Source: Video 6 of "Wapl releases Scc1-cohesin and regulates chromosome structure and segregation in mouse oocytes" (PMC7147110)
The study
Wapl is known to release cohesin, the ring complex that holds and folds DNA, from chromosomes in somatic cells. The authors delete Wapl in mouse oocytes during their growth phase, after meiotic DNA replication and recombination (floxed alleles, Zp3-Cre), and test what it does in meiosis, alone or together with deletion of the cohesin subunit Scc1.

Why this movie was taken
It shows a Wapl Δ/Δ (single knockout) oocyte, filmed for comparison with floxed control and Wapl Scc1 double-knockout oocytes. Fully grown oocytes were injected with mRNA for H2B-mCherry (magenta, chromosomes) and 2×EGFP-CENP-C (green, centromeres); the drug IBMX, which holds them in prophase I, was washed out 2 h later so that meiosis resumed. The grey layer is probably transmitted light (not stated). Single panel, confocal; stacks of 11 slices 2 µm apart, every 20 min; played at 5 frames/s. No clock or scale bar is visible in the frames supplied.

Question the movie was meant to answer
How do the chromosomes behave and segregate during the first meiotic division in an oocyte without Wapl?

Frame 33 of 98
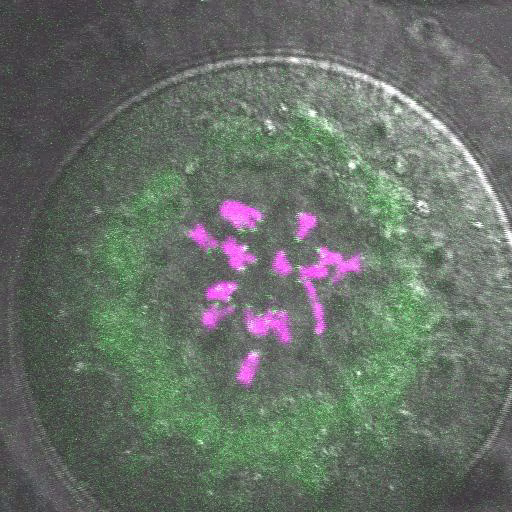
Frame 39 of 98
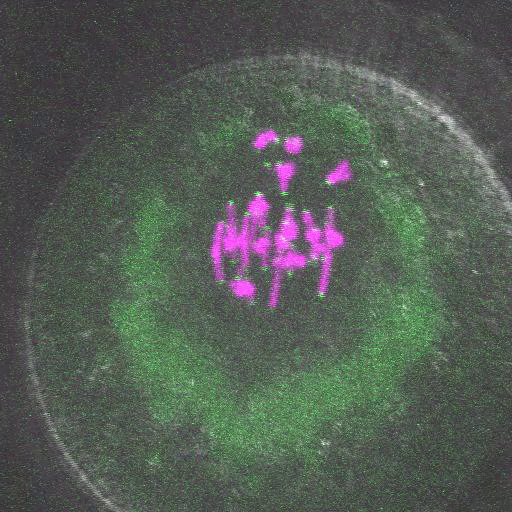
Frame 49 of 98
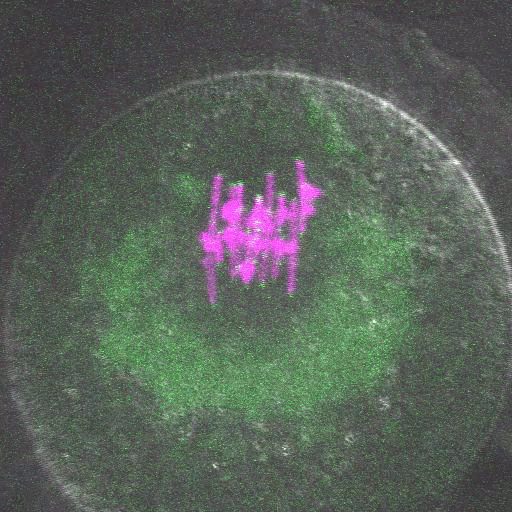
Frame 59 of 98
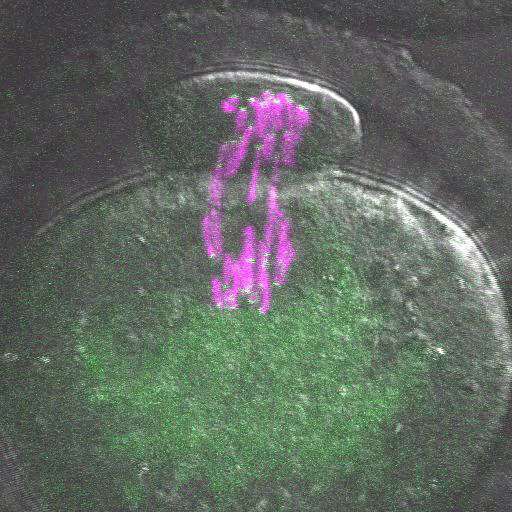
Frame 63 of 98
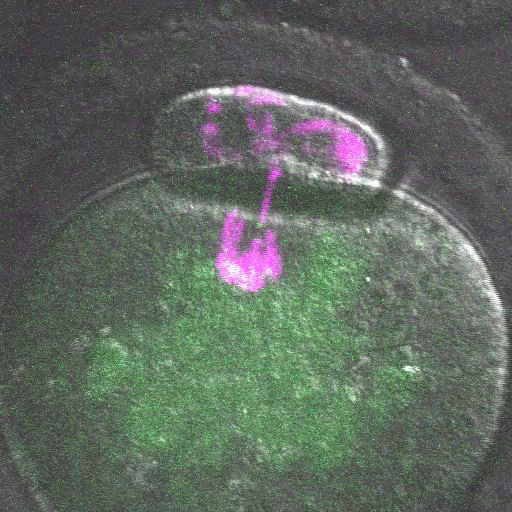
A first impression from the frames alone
Metaphase I bivalents stretch into long thin threads with CENP-C at the tips and thick side bulges. Seen: from about 6 h many bivalents are slender, parallel rods with CENP-C toward opposite ends. Short thick lobes sit along or beside the rods, and the longest rods span about a quarter of the oocyte's diameter (frames 47-55). The same oocyte had short, thick bodies until about 5 h 40 min (frame 36). Known: opposed kinetochores stretch chromatin between centromere and crossover, while chromatin beyond the crossover is not under tension and projects sideways. Inference: the thin parts are probably centromere-proximal chromatin yielding to spindle force and the lobes the relaxed distal arms. This would mean that excess or poorly turned-over cohesin makes chromosome axes long and extensible rather than stiff. Overlapping bivalents and crossover position are alternatives.

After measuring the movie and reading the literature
Egg chromosomes overstretch without the cohesin remover Wapl
In one filmed mouse egg cell lacking Wapl, which strips cohesin rings off DNA, paired chromosomes are drawn into long thin rods before they separate; the source paper already reports this stretching, and some of the longest rods are probably two chromosome pairs overlapping.

At metaphase I a mouse bivalent is pulled from both ends by its homologous kinetochores and held together at crossovers. In the Wapl-deleted oocyte of Video 6 this pull seems to draw many bivalents into slender parallel rods, with CENP-C at the outer tips and thick lobes to the side. Nothing mechanical could be tested here: there is no 3D data, no removal of tension and no crossover map. Each time point is stored twice, so the claim rests on 11 images of one cell.

Two of 12 hand-chosen profiles have just two CENP-C peaks, 57 and 67 pixels apart; a third, of 61 pixels, has an inner peak and may be a repeat of the first. Threads are about 8-9 pixels wide and the lobe lies near the middle. That is the form expected if chromatin between centromere and chiasma yields and the distal arms are slack. Separate bodies in two floxed controls and the Wapl Scc1 double knockout have median lengths of 19-22 pixels, at most 36, and widths of 15-18, though some are end-on or earlier in meiosis. By eye, stretched metaphase bivalents occur in two of three Wapl knockout movies (V6, and more weakly V2), and in none of three others; V3 shows threads only near anaphase.

Several results limit this. Rods of 106-135 pixels carry inner CENP-C peaks, so many may be two bivalents overlapping or end to end. Automatic object lengths and a thinness score did not separate genotypes, and thin skeleton length was already high before frame 37. Earlier in metaphase, bands in V1 and V5 were as deep as in the knockouts; only at the last time point before anaphase were V6 and V2 deeper, 111 and 105 against 60-79 pixels.

The paper reports the finding: Wapl depletion induced stretching of bivalents at the metaphase I plate, with this same oocyte in Fig. 3A. It suggests altered chromosome rigidity, and in the review file the authors speculate that extra cohesin loops limit condensin loops. A reviewer did not see the stretching and found it unquantified. The first reader's interpretation is therefore close to the authors' own.

The cause is open. The compact double knockout ties the form to Scc1, but pull was not measured, and Sgol2-deficient oocytes stretch their bivalents through lost MCAK recruitment, without longer spindles. What is left as new is small: a rough measurement, a caution about the longest rods, and a hint from two or three bivalents that only chromatin under tension thins.

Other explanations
(1) Overlapping or end-to-end bivalents: inner CENP-C peaks support it for rods over 100 px (0.65 for most of these); it does not explain the two clean bivalents (whole effect 0.1).
(2) Viewing angle: V6 is side-on, V3 and V4 often end-on. V1 frames 42-50 and V5 frame 64 include side-on or oblique views that stay short. Whole effect 0.1.
(3) Greater pull or altered kinetochore-microtubule dynamics, as in Sgol2-deficient oocytes: not tested for Wapl; 0.3 as main cause.
(4) Extra chiasma-like links changing the load path (Fig. 2C: about 65% versus 20% of bivalents with more than one, read by eye from the plot): untested; 0.15.
(5) Neighbours sticking together as lobes: cannot be excluded inside the crowded band; less likely at isolated edge bivalents.

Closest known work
PMC7147110 (source; opened): same oocyte, same stretching, same rigidity idea. Left over: a rough length and width, the thread-plus-lobe form, and the overlap caution for the longest rods.
PMC3816256 (Sgol2, mouse oocytes; opened at 'stretch' passages), nearest outside the source: increased interkinetochore distance on bi-oriented metaphase I bivalents without longer spindles; cause there is lost MCAK recruitment, not Wapl or Scc1.
Abstracts only: PMC12118822 and PMC11042376 (condensin displaces extrusive cohesin in mitosis), PMC8054420 (WAPL in porcine oocytes, checkpoint), PMC2562520 (condensin II in Drosophila male meiosis, anaphase I bridges).

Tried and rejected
Thin-fraction score (mask narrower than 13 px): late medians V6 0.24, V2 0.12, V3 0.26, V1 0.21, V4 0.23, V5 0.03; does not separate genotypes, as small control bivalents also count as thin. Thin skeleton length: late V6 250, V3 198, V2 127, V1 107, V4 92, V5 45 px; fits the reading but V6 was already 211 early, so it may reflect brightness and spreading. Automatic object length: V6 not longer than controls, since rods merge. Band extent: confounded by rotation, view and misaligned bivalents; early V1 and V5 values overlap with KO. H2B per length not attempted on saturated, compressed projections.

